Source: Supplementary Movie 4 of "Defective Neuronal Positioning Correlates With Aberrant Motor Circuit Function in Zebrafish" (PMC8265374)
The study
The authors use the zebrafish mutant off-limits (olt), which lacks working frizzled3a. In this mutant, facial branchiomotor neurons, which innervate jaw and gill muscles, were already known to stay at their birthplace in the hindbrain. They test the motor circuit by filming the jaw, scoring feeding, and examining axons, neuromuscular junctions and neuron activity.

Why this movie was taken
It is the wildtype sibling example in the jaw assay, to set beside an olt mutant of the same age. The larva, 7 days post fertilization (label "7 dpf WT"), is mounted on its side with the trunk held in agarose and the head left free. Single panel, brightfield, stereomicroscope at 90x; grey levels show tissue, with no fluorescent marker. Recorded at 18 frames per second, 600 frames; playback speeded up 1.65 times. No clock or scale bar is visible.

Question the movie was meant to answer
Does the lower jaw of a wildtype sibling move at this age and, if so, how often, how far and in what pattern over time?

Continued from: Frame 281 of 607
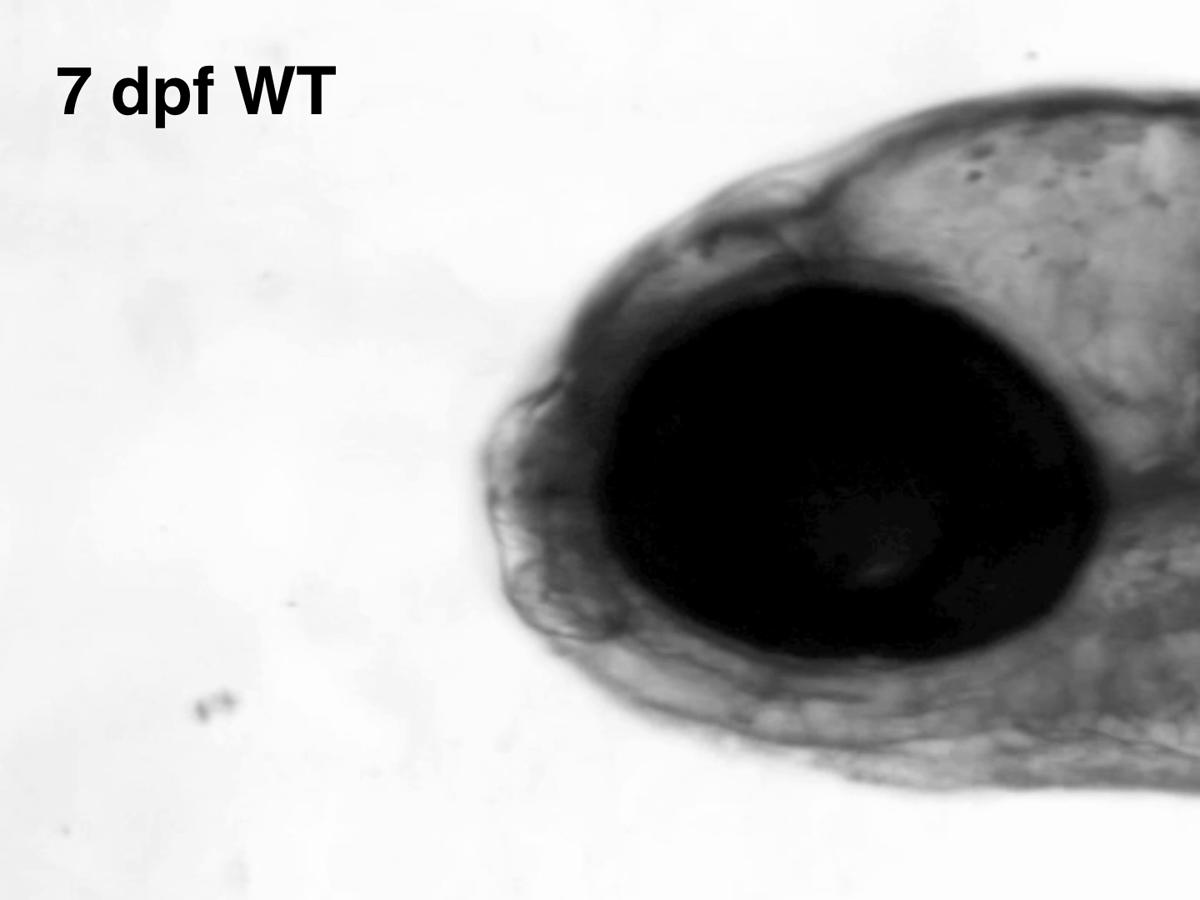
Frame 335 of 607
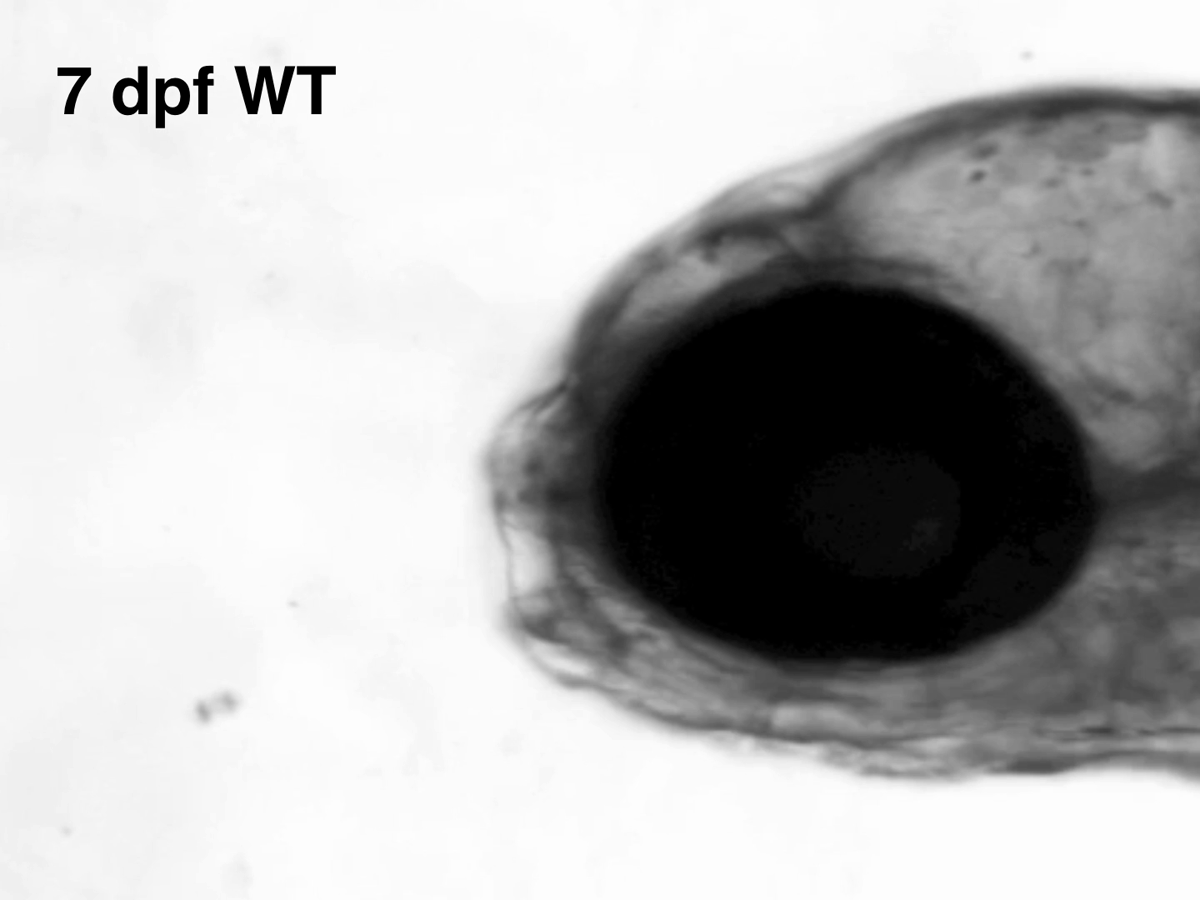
The jaw circuit opens the mouth three times in about 3 s, at evenly sampled intervals of about 1.3 s. From the tuck, the larva shows a moderate gap at 0.3 s over a nearly full floor, closes to a tuck with the floor filled out by 1.0 s, opens widely at 1.7 s, closes again within 0.33 s, and opens widely once more now. Strokes may still be hidden between pictures 0.33 s apart, so the true beat could be faster than these three suggest.

At the two wide openings the ventral wall behind the eye draws up and creases, and it fills out between them. At the first, smaller gap the floor stays nearly full. That difference need not mean weaker hyoid recruitment: the picture may have caught the jaw on its way closed, after the floor had dropped.

The eye stays almost still at the first opening. At the last one its rear edge shifts forward and the lens glint fades, whereas an earlier opening coincided with a rearward step. This reversal weakens mechanical coupling as the main cause and favours independent turning by extraocular muscles.

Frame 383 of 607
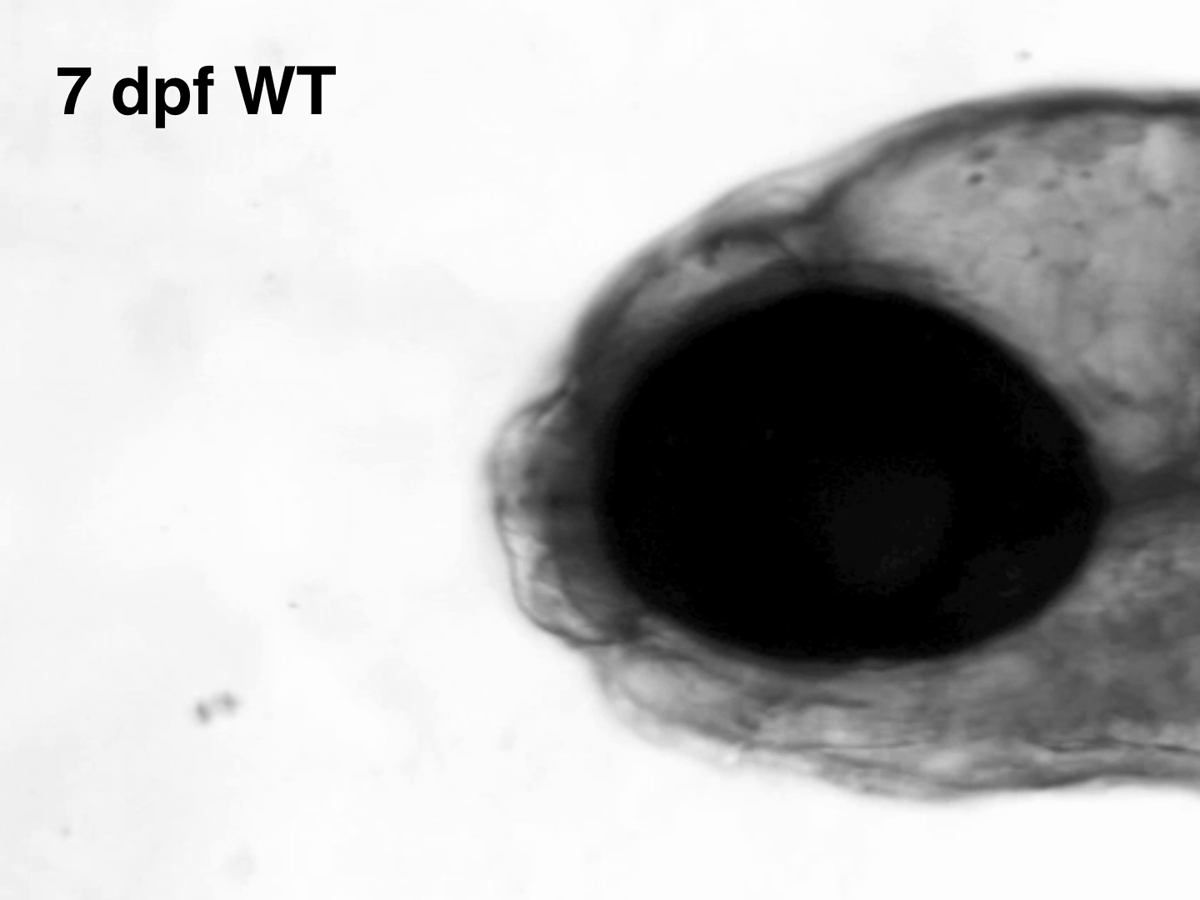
The jaw circuit closes the mouth, opens it widely once more, and then passes through a small lowering into a deep tuck, over about 2.7 s. The jaw is near closure by 0.33 s, swings down to a clear gap at 1.0 s with the rear wall drawn up, and is shut again 0.33 s later over a filled-out floor. This opening follows the previous one by about 1.0 s.

At 2.1 s the jaw tip is slightly lowered and the floor beneath the eye is lifted, taut and smooth, while the wall behind the eye is full. The hyoid region therefore rises under the mouth and bulges toward the gills, without the crease of a wide gape. Hyoid contraction squeezing the mouth cavity just before or at the start of an opening would probably do this. By the end the jaw is pulled up hard against the snout and the front of the mouth floor bulges below.

The deep tuck again comes with a full floor, as it did just after earlier openings, so it probably ends a stroke rather than being a separate, stronger adductor burst. The eye drifts slowly rearward over the interval, with no step.

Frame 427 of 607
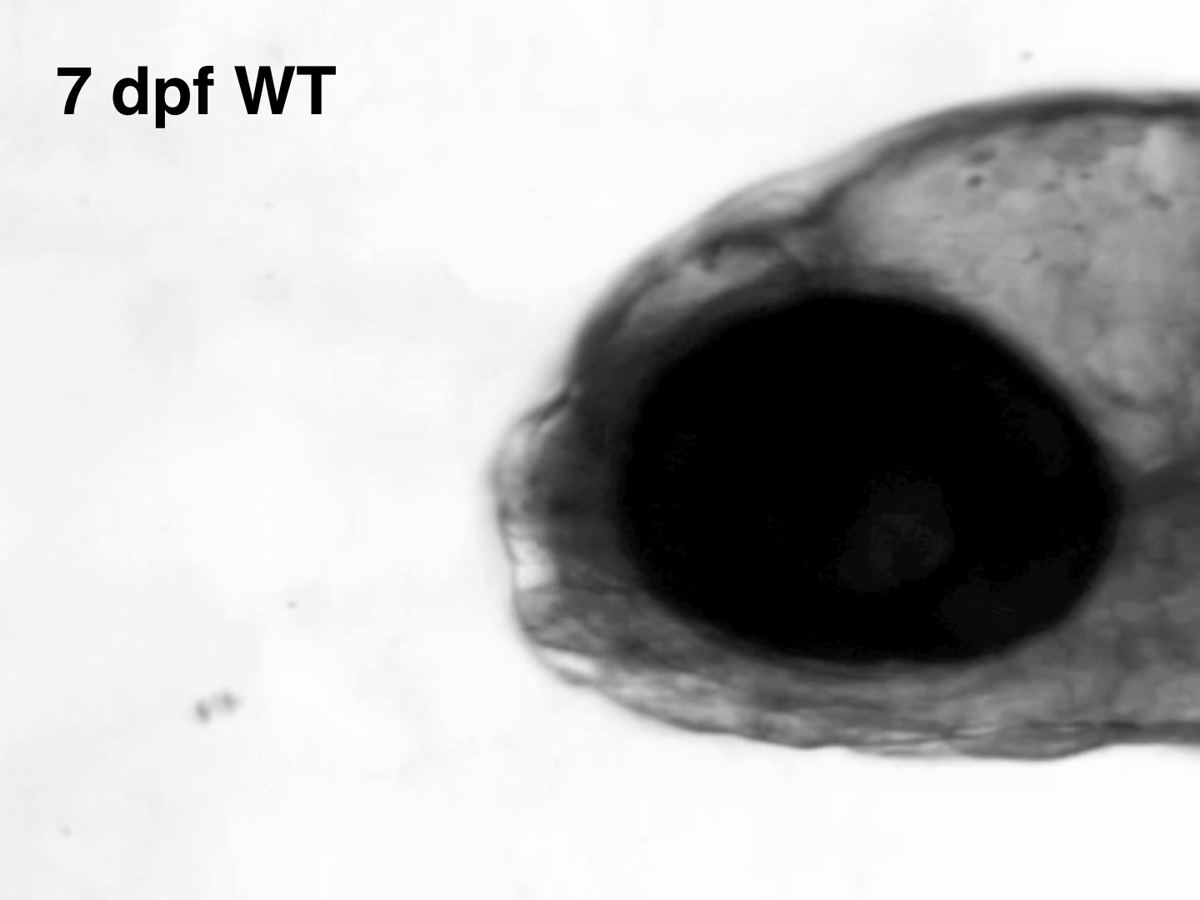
The jaw circuit releases the deep tuck and drives two clear openings, sampled about 1.4 s apart. The jaw eases to near closure for two pictures and swings wide at 1.0 s. It is closed again over a filled-out floor at the next three pictures, then lowers by 2.4 s to a somewhat narrower gap beneath the snout.

The hyoid region behaves very differently at the two. At the first, the floor lifts modestly and creases, as in earlier strokes. At the second it is drawn up nearly flat against the tissue beneath the eye, by about 7% of the eye's length, more than at any stroke so far. The larger lift comes with the smaller gape, so floor elevation does not simply scale with jaw lowering. Hyoid muscles, including facial-innervated ones, probably contract harder here, compressing the mouth floor before the jaw has fully dropped.

The snout and front of the head also start to tip downward, by about 2% of the eye's length. The eye barely moves at the first opening, but at the second its rear edge steps rearward, opposite to the opening at the end of the interval before last. Jaw lowering alone thus does not set its direction.

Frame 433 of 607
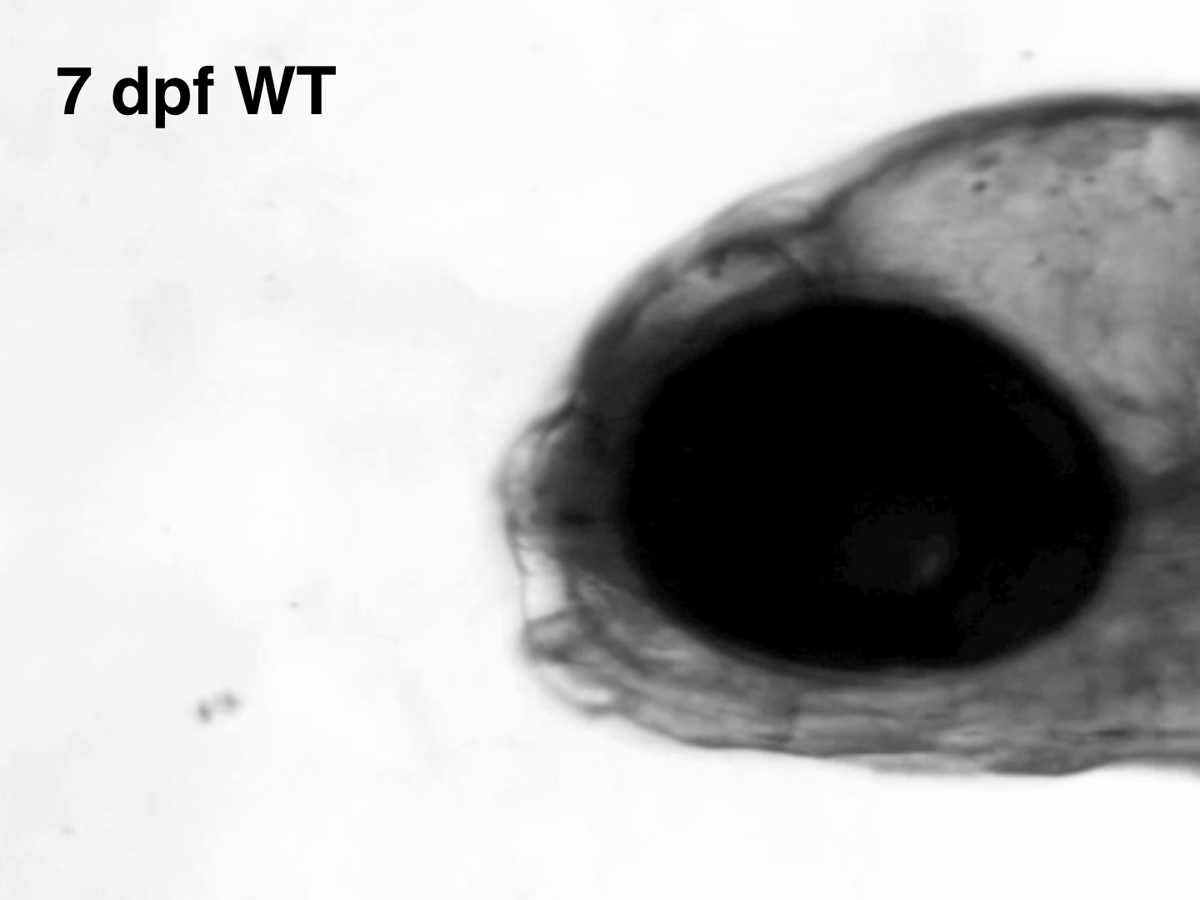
The jaw circuit lowers the jaw further, so the mouth goes from a moderate gap to one of its widest gapes within one picture interval of about 0.33 s. This may be a second burst of opener drive or simply the peak of the same stroke; the sampling cannot separate them.

The whole head moves at the same time. The snout drops by about 2% of the eye's length and the braincase by about half as much, so the larva is pitching its head downward. The mouth floor drops with it and its folds partly smooth out, but it falls about twice as far as the eye does, so it has also moved away from the eye. The floor lift seen a moment ago is therefore partly released at the wide gape. Relaxation of the interhyoideus could explain this, as could hyoid depressors such as the sternohyoideus, which is a hypobranchial rather than a facial-innervated muscle (PMC2270811). Floor lowering with a wide gape would probably draw water in, though no flow is visible.

The lens glint brightens as the eye and braincase shift together, so head motion explains much of this eye change.

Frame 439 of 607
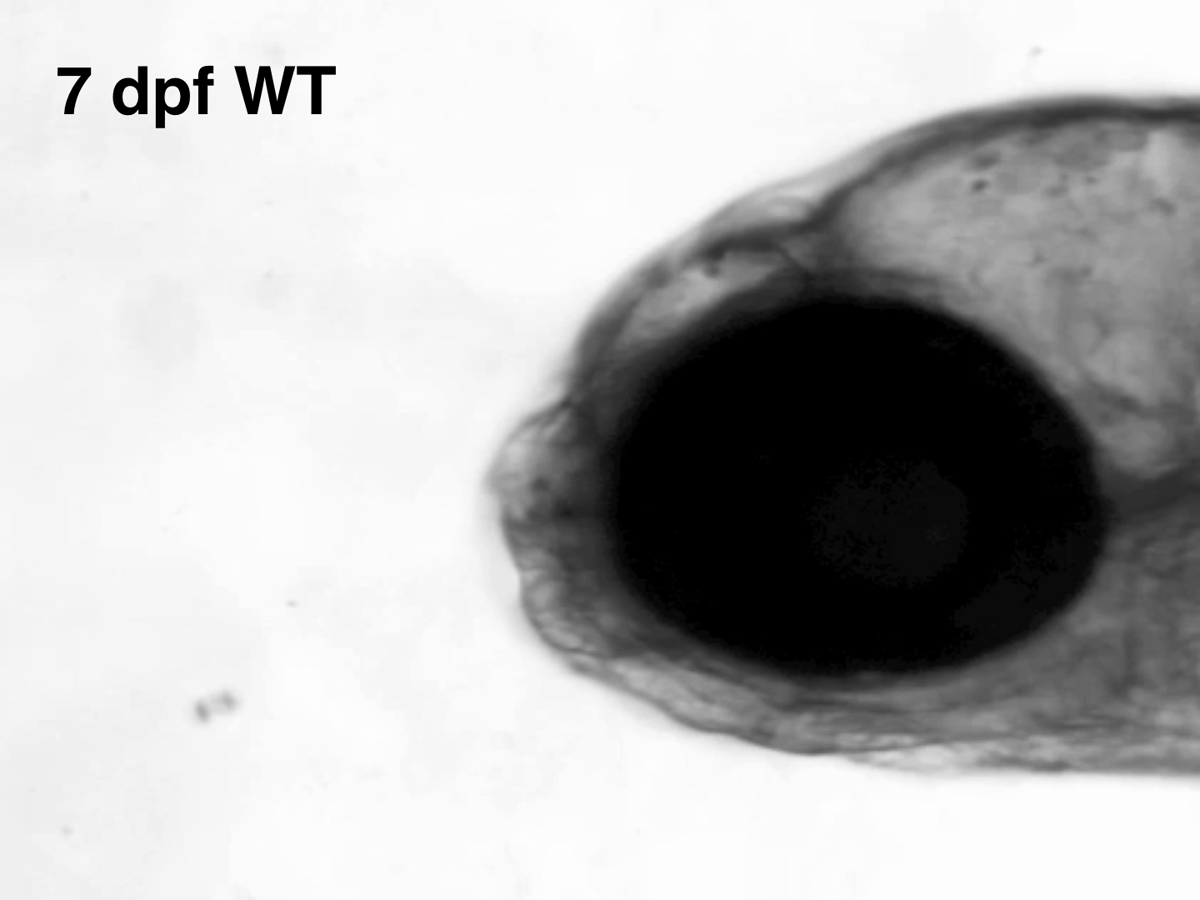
The jaw circuit closes the mouth from one of its widest gapes in about a third of a second or less. The jaw tip has swung up against the snout and the gap is gone, but without the deep tuck or front bulge seen after some closures. A burst in the adductor mandibulae as the openers relax probably does this, with elastic recoil helping. The mouth was open at two successive pictures and closed at those on either side, so if this was one stroke it lasted between about 0.3 and 1.1 s.

The front of the mouth floor rises with the jaw, while the wall farther back changes little and stays lifted. Lifting the front floor after the mouth seals would suit pushing the water just taken in back toward the gills, though no flow is visible.

The eye's front edge moves back and its rear edge moves forward, so its outline shortens by about 6% while the braincase stays put and the snout hardly shifts; the lens glint fades too. Extraocular muscles probably turned the eye, since a pull from the closing jaw would shift the whole outline one way. The head keeps the downward tilt it has just taken up.

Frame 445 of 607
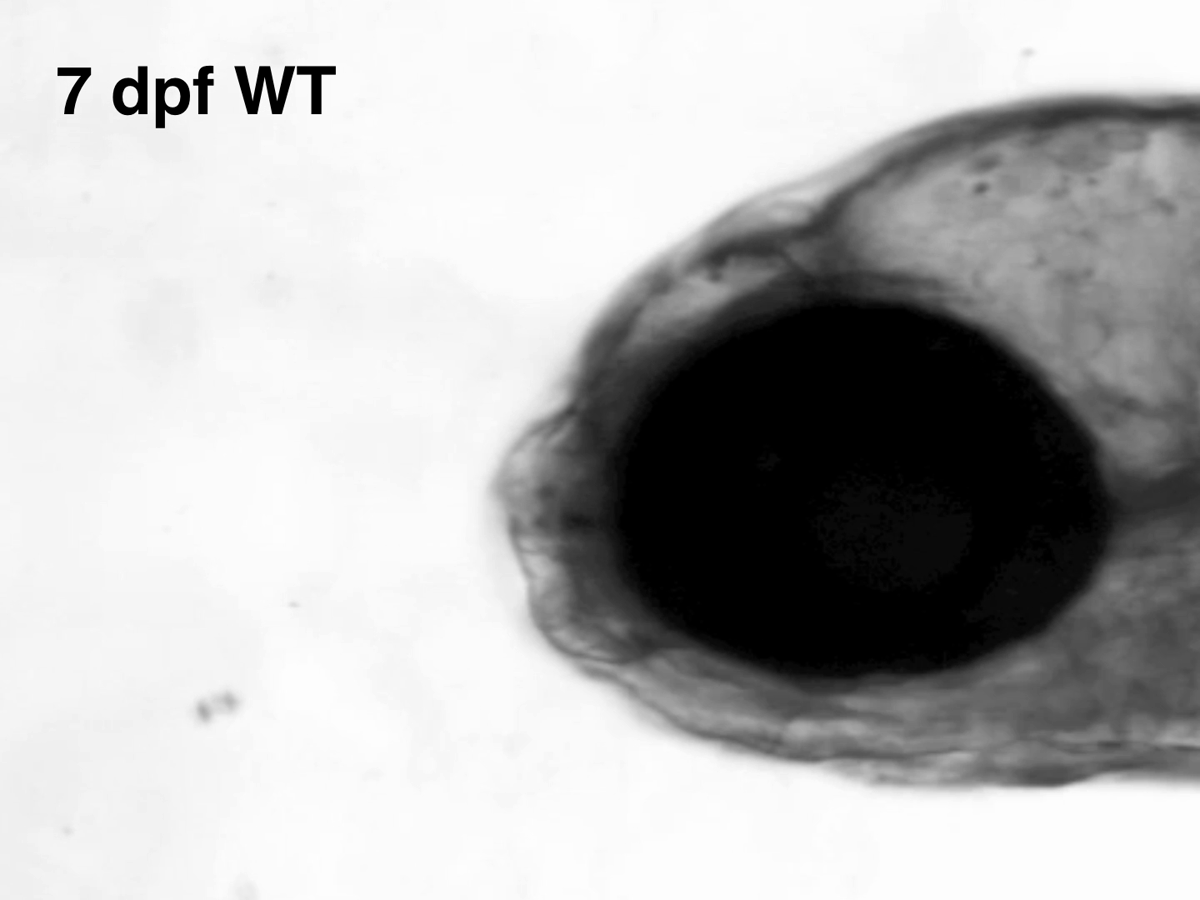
The larva keeps its mouth closed while the hyoid region expands, so the jaw and floor finish this cycle separately. Within one picture interval of about 0.33 s the jaw tip draws back a little, and the ventral wall beneath and behind the eye drops and fills out, by about 3% of the eye's length, without a new gape. The interhyoideus has probably relaxed after the adductor shut the mouth. Water displaced rearward by the slight tuck could help fill the floor, and active depression by another hyoid muscle is also possible, but no flow is visible.

The eye and snout shift slightly downward and rearward together, with a smaller shift of the braincase, so the front of the head dips again as the jaw tucks. The eye's outline keeps its length. This movement therefore looks like the eye being carried with the head, unlike the turn in the previous interval.

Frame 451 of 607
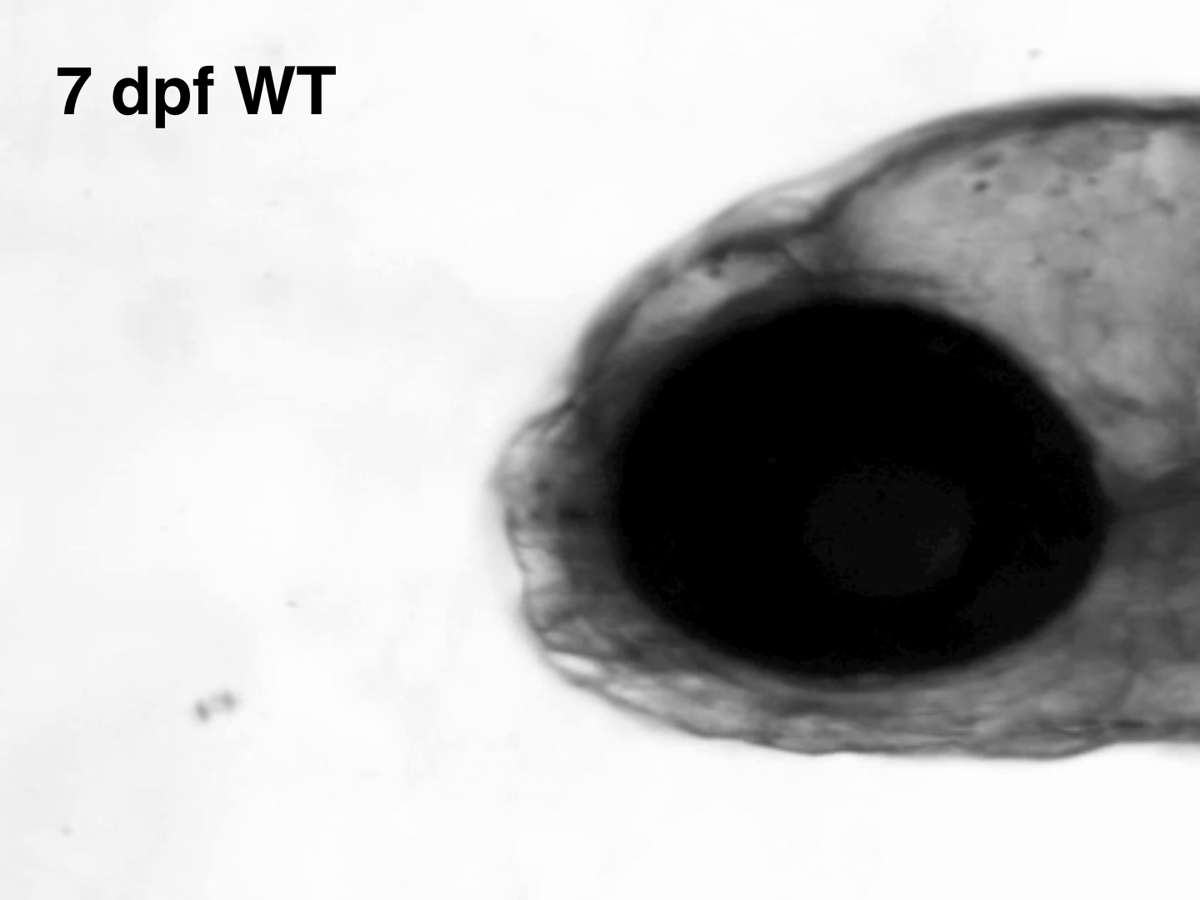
The hyoid region contracts upward again while the jaw eases out of its tuck, so the expansion in the last note was brief. Within about 0.33 s the ventral wall beneath and behind the eye lifts by about 6% of the eye's length and creases, while the jaw tip and front floor come slightly forward and down. No clear gape opens.

One muscle group could produce both movements: in zebrafish the interhyoideus, driven by facial motor neurons, joins the trigeminal-innervated intermandibularis posterior to form the protractor hyoideus, which mainly raises the hyoid and also pulls the jaw down (PMC2270811). This probably explains the repeated pairing of floor lifting with jaw lowering. Raising the floor behind a nearly closed mouth could also push water toward the gills, though no flow is visible.

The eye moves slightly forward together with the snout, and its lens shows more clearly, with the braincase almost still. The front of the head easing back up explains this as well as an eye turn would.

